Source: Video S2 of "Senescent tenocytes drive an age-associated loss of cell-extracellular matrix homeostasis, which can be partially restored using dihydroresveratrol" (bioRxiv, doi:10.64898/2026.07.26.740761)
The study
The authors isolate tenocytes (tendon fibroblasts) from the superficial digital flexor tendon of young adult horses. From each animal they keep a low-passage stock and passage a matched population repeatedly for months (high-passage), as a culture model of replicative senescence. They then compare the two populations in functional assays.

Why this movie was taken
It is the high-passage half of a scratch assay; a companion movie shows low-passage cells. Cells grew for 72 h on uncoated plastic to form a monolayer, then went into reduced serum (0.5 %) to inhibit proliferation. A pipette tip was drawn through the layer, leaving a cell-free gap. Single panel, greyscale transmitted light, no fluorescent marker; 20x objective, 37 °C. Methods give one frame every 30 min for 72 h; the file has 141 frames and no printed clock, so exact times are unsure. The last frame is black apart from the scale bar. Scale bar 100 µm.

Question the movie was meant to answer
How do high-passage tenocytes at the edges of the gap behave over about three days, and how does the gap change?

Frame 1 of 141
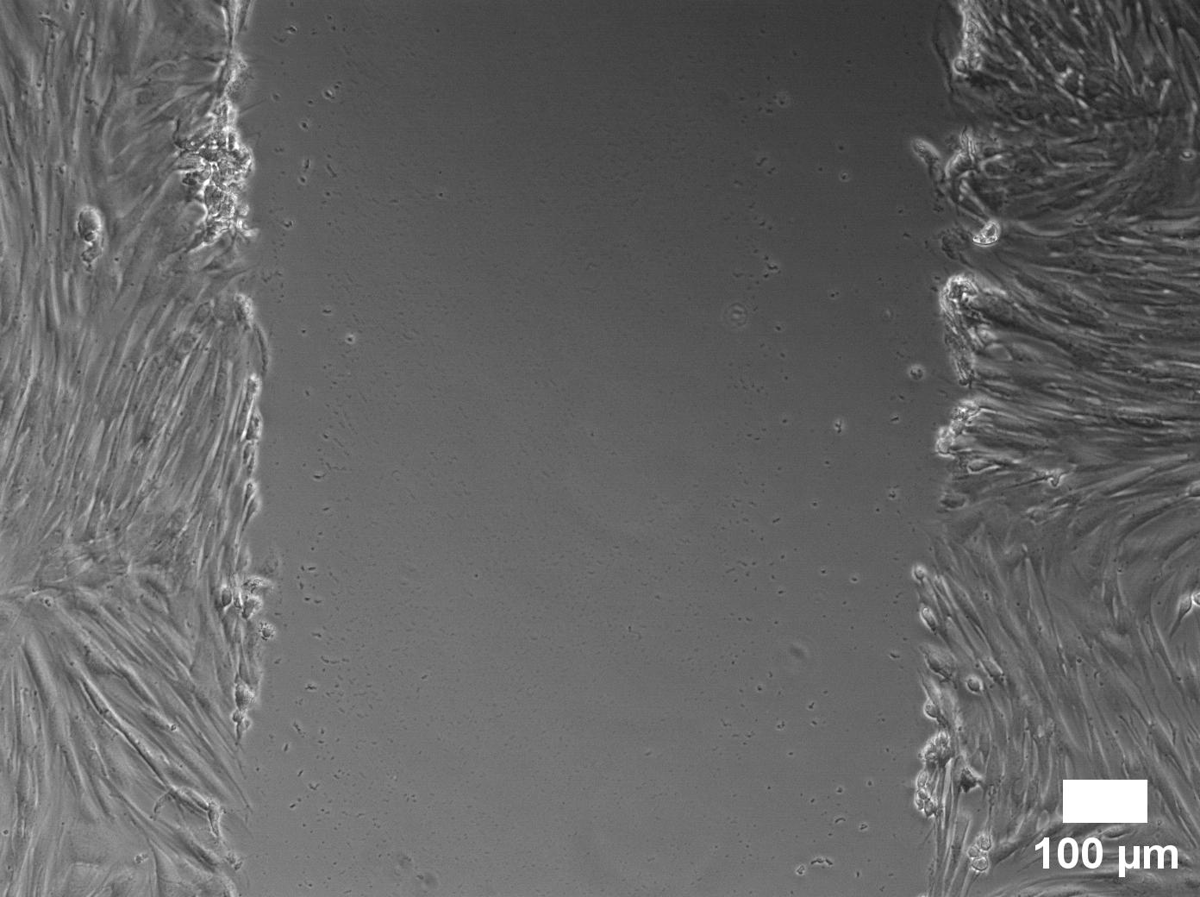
Tenocytes are the fibroblasts that build and maintain tendon collagen, and here a confluent sheet of long-passaged ones has just been cut. The spindle-shaped cells lie packed side by side in domains of shared orientation, a nematic-like order that crowded fibroblasts adopt by contact guidance from their neighbours. Along one margin many cells run nearly parallel or oblique to the cut, while on much of the opposite side they point straight at it, so the two edges begin with different geometry.

In other fibroblasts, losing neighbours on one side releases contact inhibition: Rac-driven actin assembly pushes out a lamellipodium, new integrin adhesions grip the substrate, and actomyosin pulls the rear forward. With serum at 0.5% to limit division, gap filling should report mostly migration. The experiment asks how much of that ability survives replicative ageing; senescent fibroblasts are often large, flat and strongly adherent, but morphology here cannot show which cells are senescent.

For now the system is freshly injured and unresponsive. The gap, roughly 800 µm wide, holds no spread cells, and its edges are abrupt, lined with rounded, refractile clumps that are probably cells torn or peeled back by the tip. No broad protrusions reach into the gap yet.

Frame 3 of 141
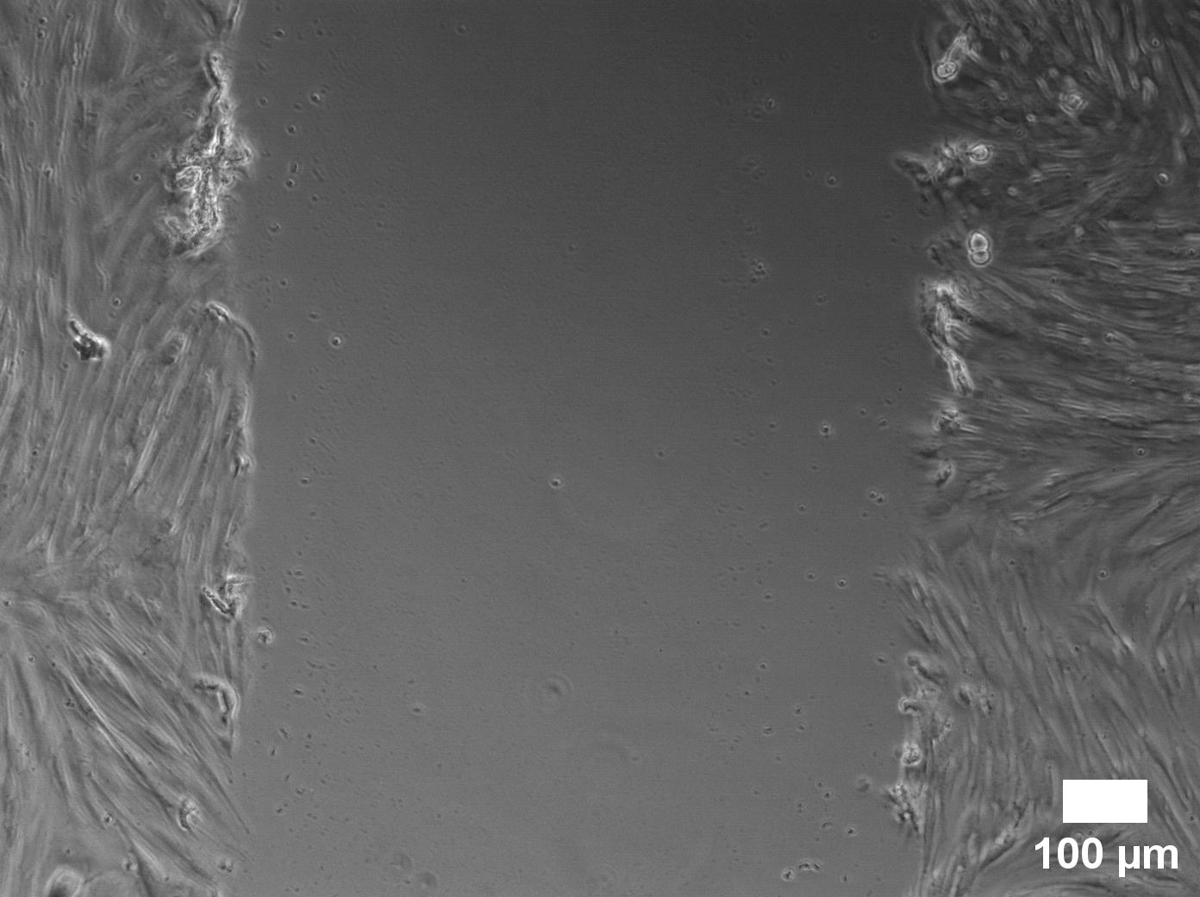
Cells at the margins are settling after the injury, and sustained migration has not begun. Many of the rounded, refractile bodies along the cut become less prominent over these two intervals, nominally about an hour, leaving a smoother margin on the side where cells lie parallel to it. Some edge cells are probably re-adhering and flattening as they rebuild integrin adhesions and cortical actin, though others may have washed off, and slightly softer focus exaggerates the change. The larger clumps persist and change shape without spreading, which fits the idea that they are torn, folded-back sheet or dying cells.

Against the particles on the bare plastic, the edge where cells point more toward the gap extends at most some 20 µm, with a few thin tips reaching out; the opposite edge barely moves. Such a small gain could be spreading or relaxation of the cut sheet. Behind both margins the cells keep their alignment, so the injury has not visibly reorganised the monolayer.

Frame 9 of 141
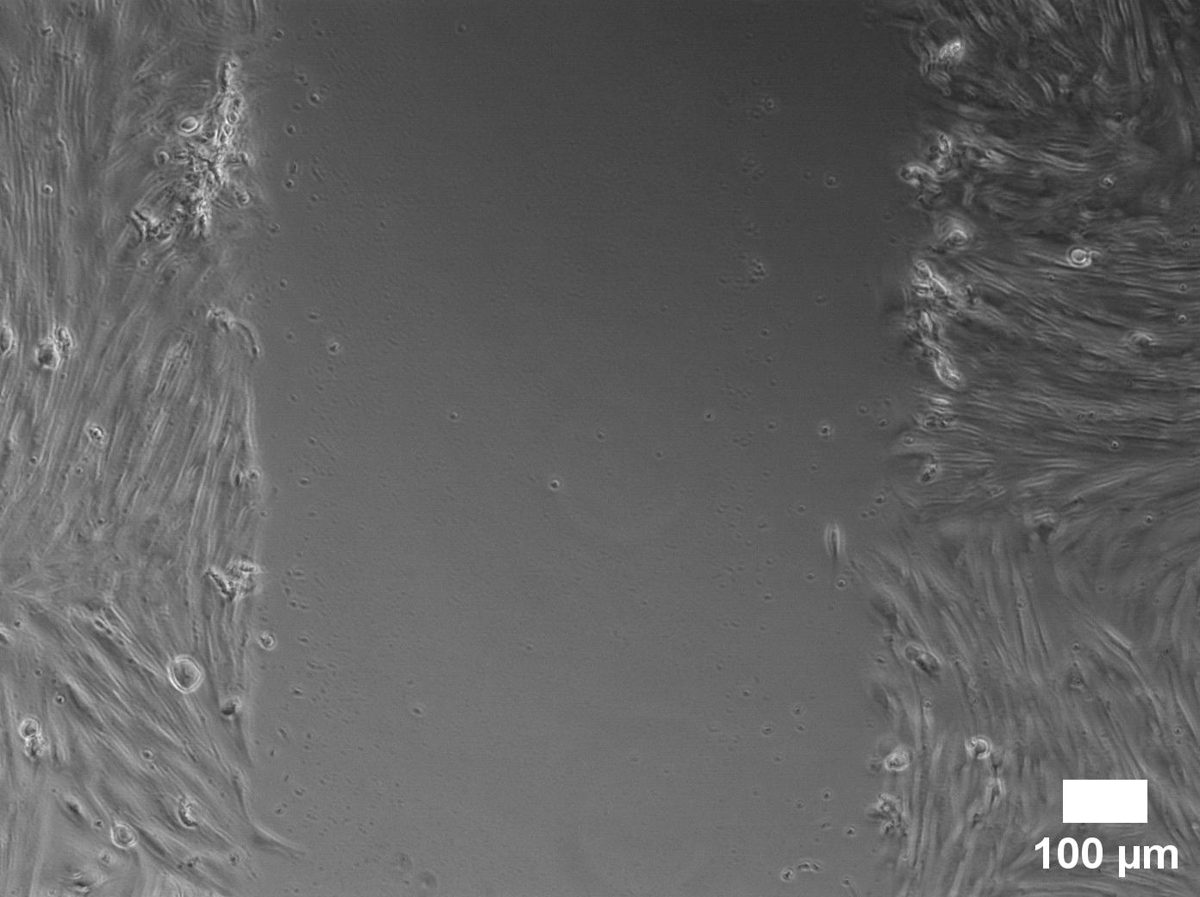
The tenocytes have now begun to migrate, though hesitantly and unevenly. Over a nominal three hours, the margin opposite the smooth edge advances roughly 20 to 50 µm past fixed particles on the plastic. The gain is largest where its cells lie oblique or nearly parallel to the cut, so pointing at the gap is not required for an early lead. One small spindle cell leaves that margin and ends about 35 µm ahead of it, aligned along the cut, which suggests weak neighbour attachments there.

The smooth edge barely shifts, except where obliquely aligned cells meet the gap: one extends a tapered process about 50 µm, probably actin-driven and seeking new integrin adhesions. Clumps on the advancing margin move slightly gapward with it, so they are probably attached to living cells.

Rounded, refractile cells appear briefly within both sheets. They could be dividing despite low serum, detaching, or drifting over the layer; no clear daughter pairs settle the question.

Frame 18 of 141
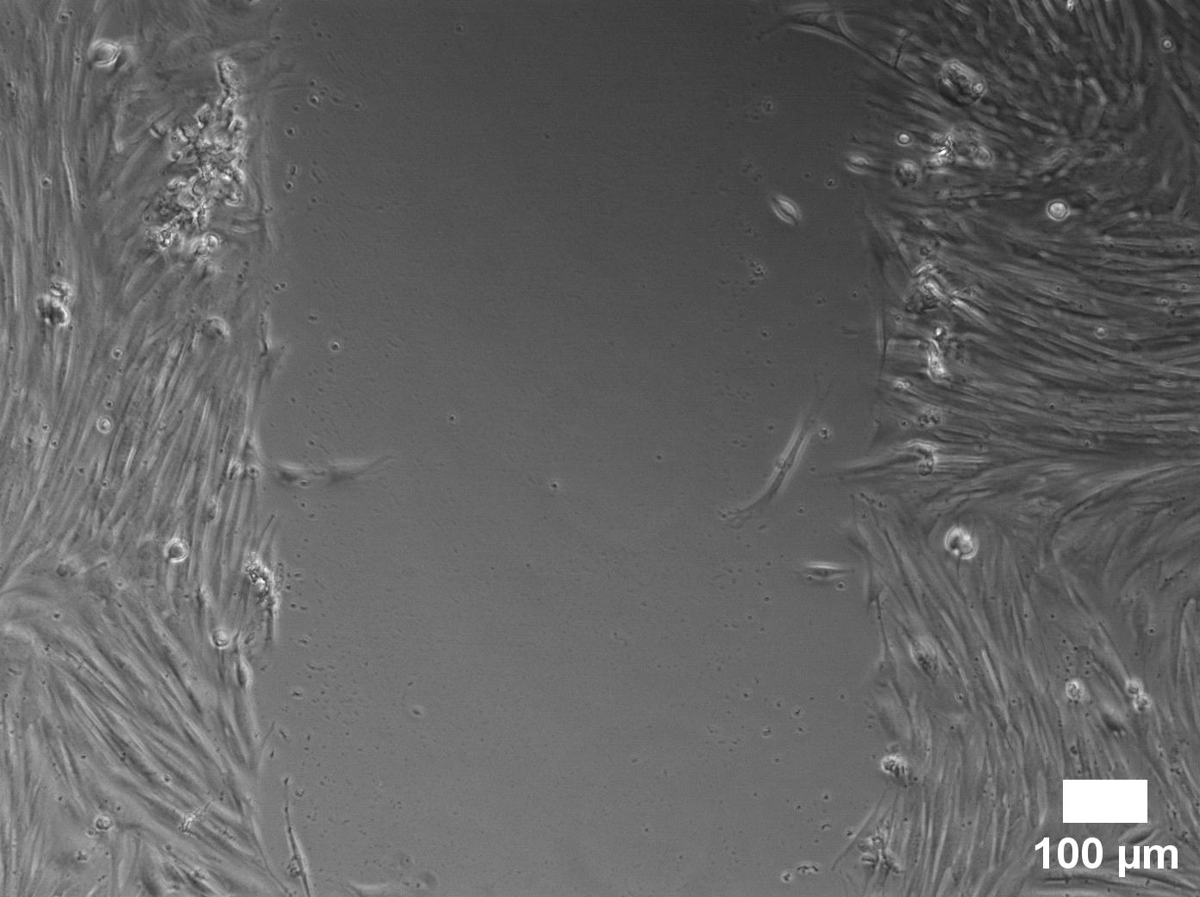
The tenocytes now move from hesitant spreading to individual escape, while the sheets behind them advance far less. Over a nominal 4.5 hours, cells leave both margins. One from the obliquely aligned side pushes out a forked front by some 80 µm, frees its rear from the sheet about two hours after starting, and draws together into a compact body. It then turns and stretches along a new line to roughly 200 µm, with one branch of the fork left trailing as a thin end. Release from the sheet was prompt; adhesions under the abandoned branch are probably slower to let go.

From the previously quiet smooth edge, one cell, or two in tandem, reaches about 150 µm straight across the plastic, so parallel alignment delayed exit without preventing it. The small early spindle cell apparently drifts along the cut, doubles back and turns crosswise: motile but poorly directed.

Where cells point at the gap, thin lamellae spread past the clumps, then a long cell settles along the margin, making a smooth border some 40 µm farther out.

A two-lobed refractile body briefly appears within that sheet, suggesting a division, though daughters cannot be followed.

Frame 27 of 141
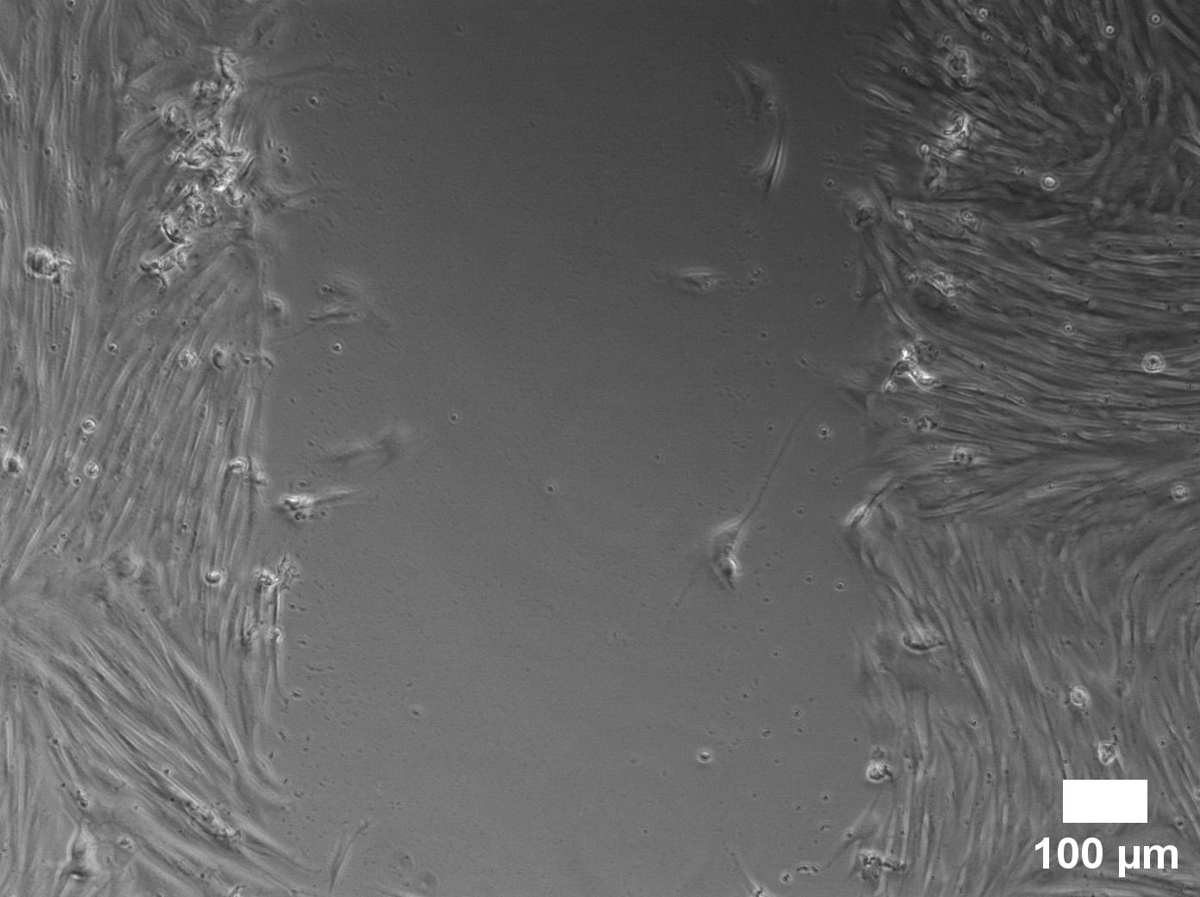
The tenocytes are now dispersing into the gap mostly as single cells, while both sheet margins hold nearly still, so the gap remains roughly 700 µm wide. The cell with the forked front hauls its body another 100 µm or so but leaves a taut tail of about 150 µm. This supports slow rear release: protrusion and contraction work, while old adhesions probably persist. The body then slows as the early small spindle cell runs into it and stays beside it.

Small cells behave differently. One slips out between clumps and covers roughly 200 µm in a nominal three hours, with a turn along the cut. Another rounds for about two hours, then re-spreads with no clear division, suggesting weak, labile adhesion. The population is therefore mixed in motility, though senescence cannot be assigned from size alone.

From the smooth edge, the tandem process resolves into a cell detached from the margin, and another emerges nearby, yet the cells behind them stay parallel and do not follow.

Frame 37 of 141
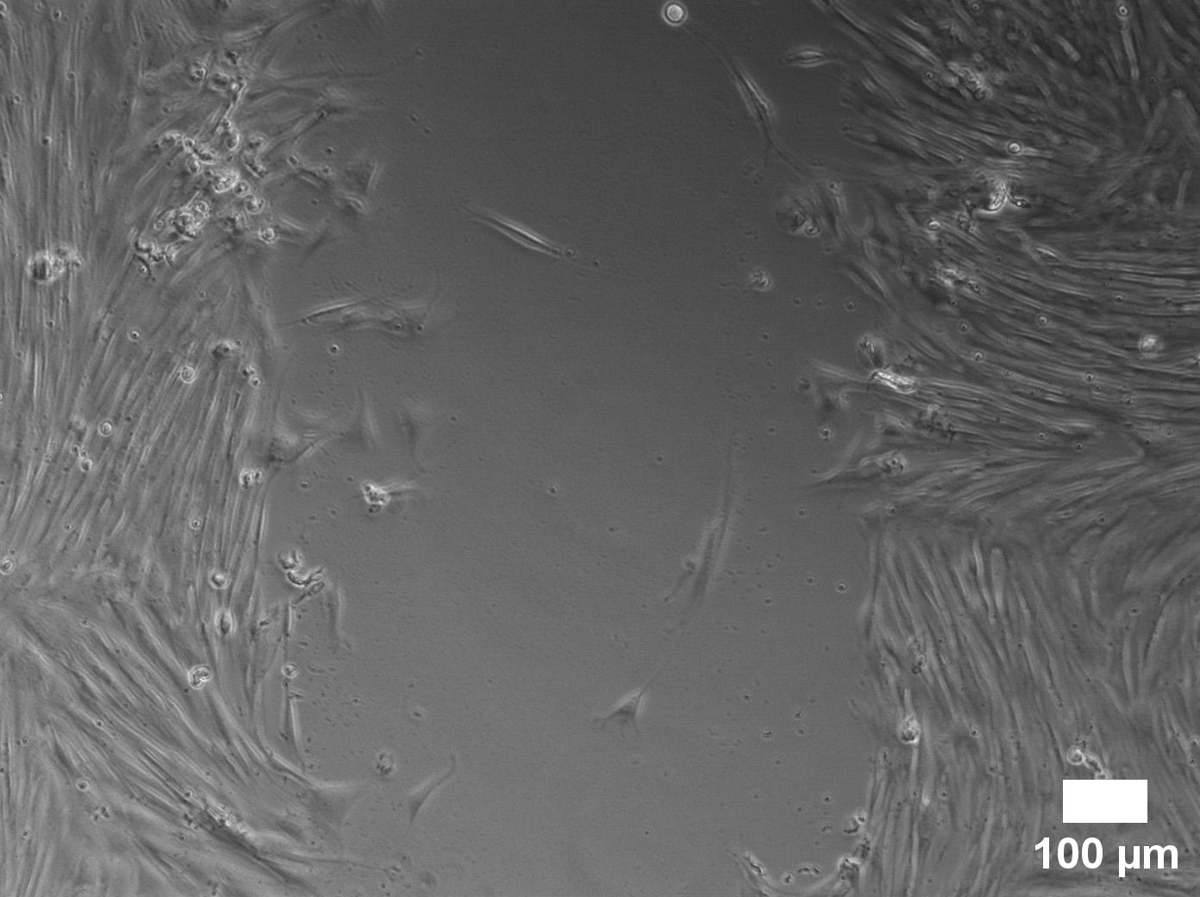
The tenocytes are still colonising the gap mainly as loosely connected individuals, but parts of both sheets now follow. Where cells point at or oblique to the gap, a clump-tipped corner advances steadily by about 70 µm over a nominal five hours, with aligned cells streaming behind it; just below, others push out lamellae. Across the gap, cells also fan out past the debris. The neighbouring margin of parallel cells hardly moves, so orientation now seems to matter more than it did early on.

The paired cells part: the long-tailed one shifts back along its tail while its small partner travels roughly 200 µm away. This resembles contact inhibition of locomotion, though tail tension could also pull the body back. The tail then disappears, so its adhesions were slow to release, not permanent; the cell elongates with little net progress.

A small spindle cell crosses the midline, covering about 200 µm before slowing. Just ahead of the opposite parallel edge, a spread free cell rounds, appears as two rounded bodies half an hour later and is flat again by the next frame: probably a completed division despite low serum. Another cell rounds up at the end, either preparing to divide or detaching.

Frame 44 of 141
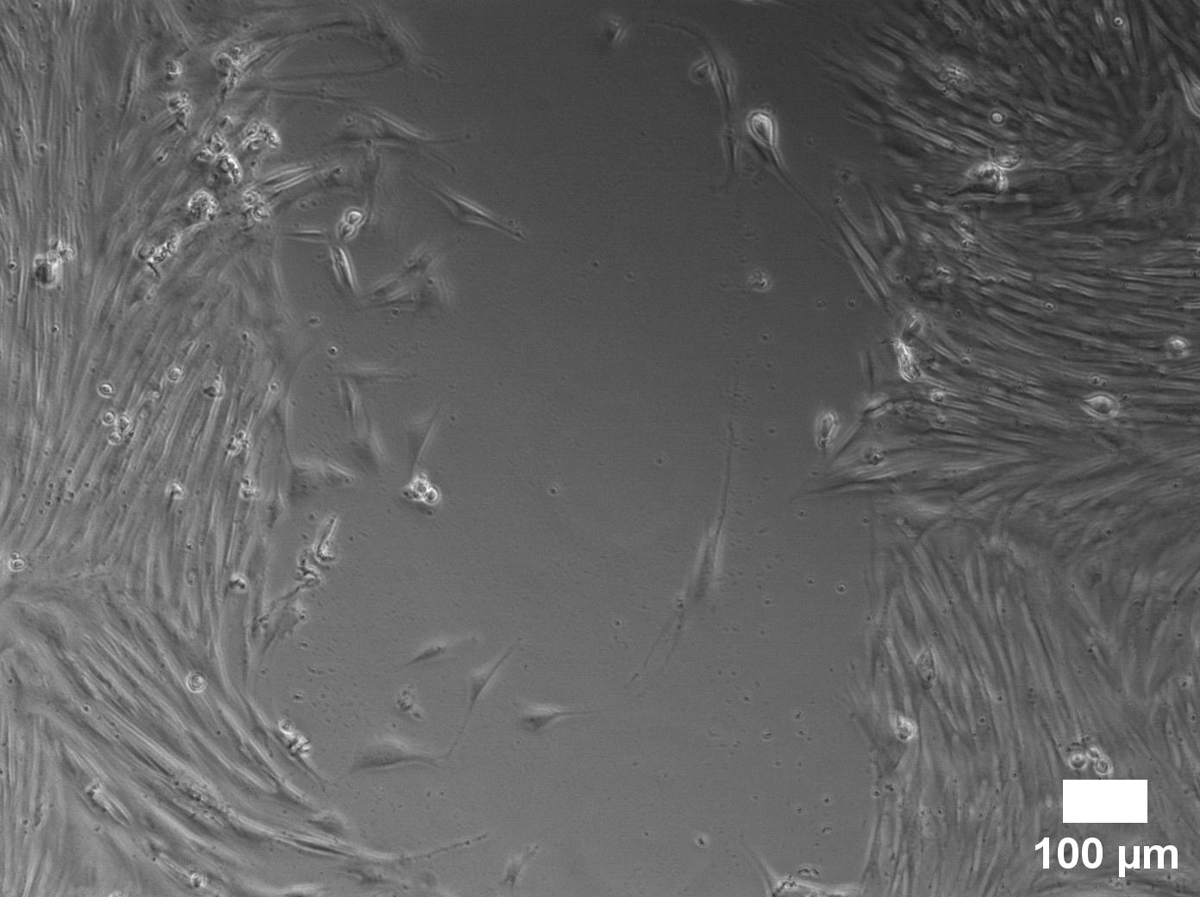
The tenocytes are gaining and losing ground at once, so motility is not turning into closure. Over a nominal 3.5 hours, the clump-tipped corner stops advancing. Its leading lamellae pull in, some cells there become rounded and refractile, and those just above it line up along the cut. New adhesions probably failed under tension, or cells rounded before division; no clear daughters appear. Pointing at the gap therefore does not guarantee sustained advance.

Opposite, an obliquely aligned stream keeps extending, its tip reaching roughly 100 µm farther, while a neighbouring margin cell breaks free.

Free cells wander: one moves about 130 µm largely along the cut, and two others drift 50–100 µm back toward that margin. This fits weak directional guidance once neighbours are lost. The long-tailed cell stretches to about 300 µm, but its body shifts only some 40 µm, so lengthening still outpaces translocation.

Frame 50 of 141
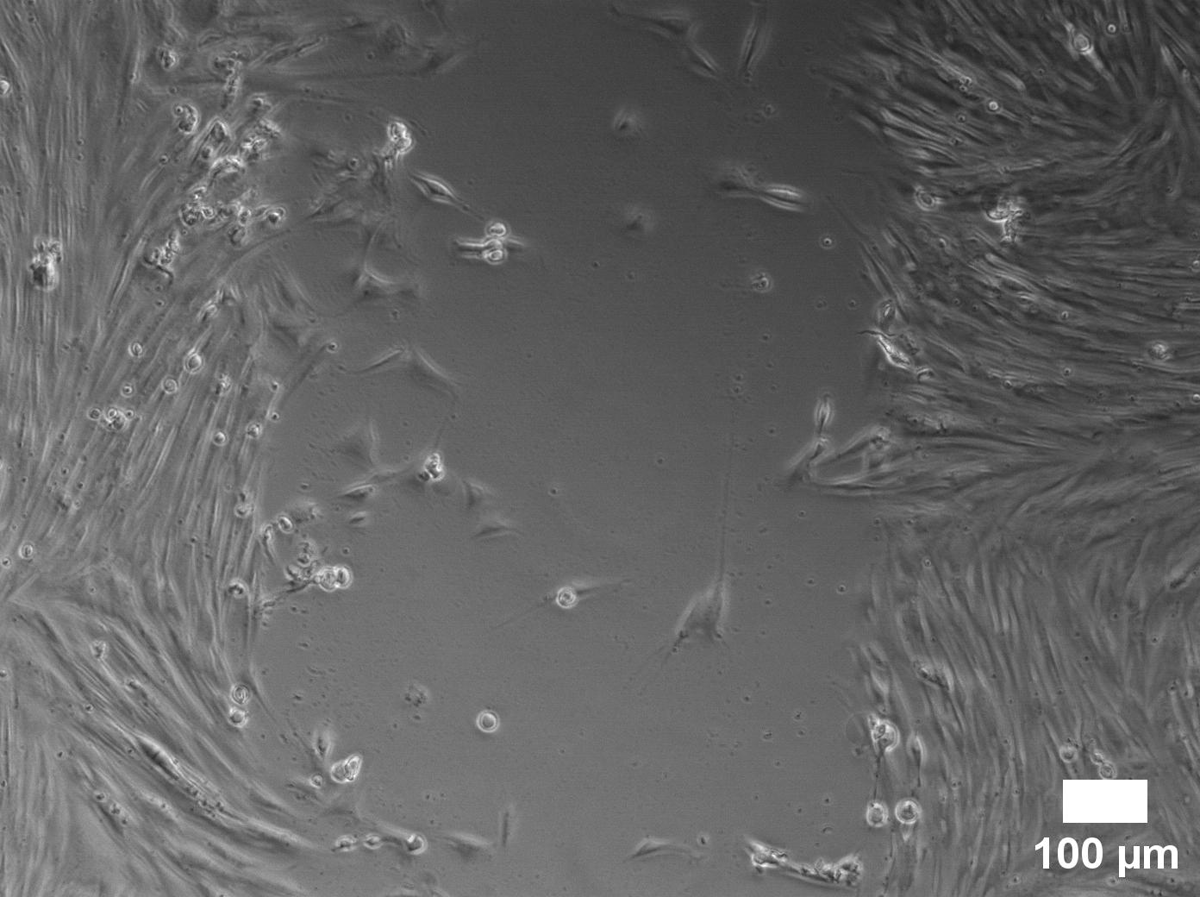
The tenocytes are now dividing in numbers as well as migrating. Over a nominal three hours, the teardrop-shaped free cell beyond the oblique margin becomes two-lobed, then re-spreads as two spindle cells lying end to end. Near the opposite margin another rounded cell cleaves and flattens within about an hour, several more free cells there become two-lobed, and two-lobed forms appear at the clump-tipped corner, where elongated cells follow. This order fits mitotic rounding, when adhesions loosen and cortical tension rises, followed by cytokinesis and re-adhesion.

Some of the rounding at that corner was therefore probably mitosis, low serum is not fully blocking the cell cycle, and gap filling does not report migration alone. At least some high-passage cells are therefore not senescent; space at the edge may favour division, though refractile cells also appear within the sheets.

The margins gain little while cells are rounded. The long-tailed cell broadens its front and moves about 60 µm, still tethered by a thin tail.

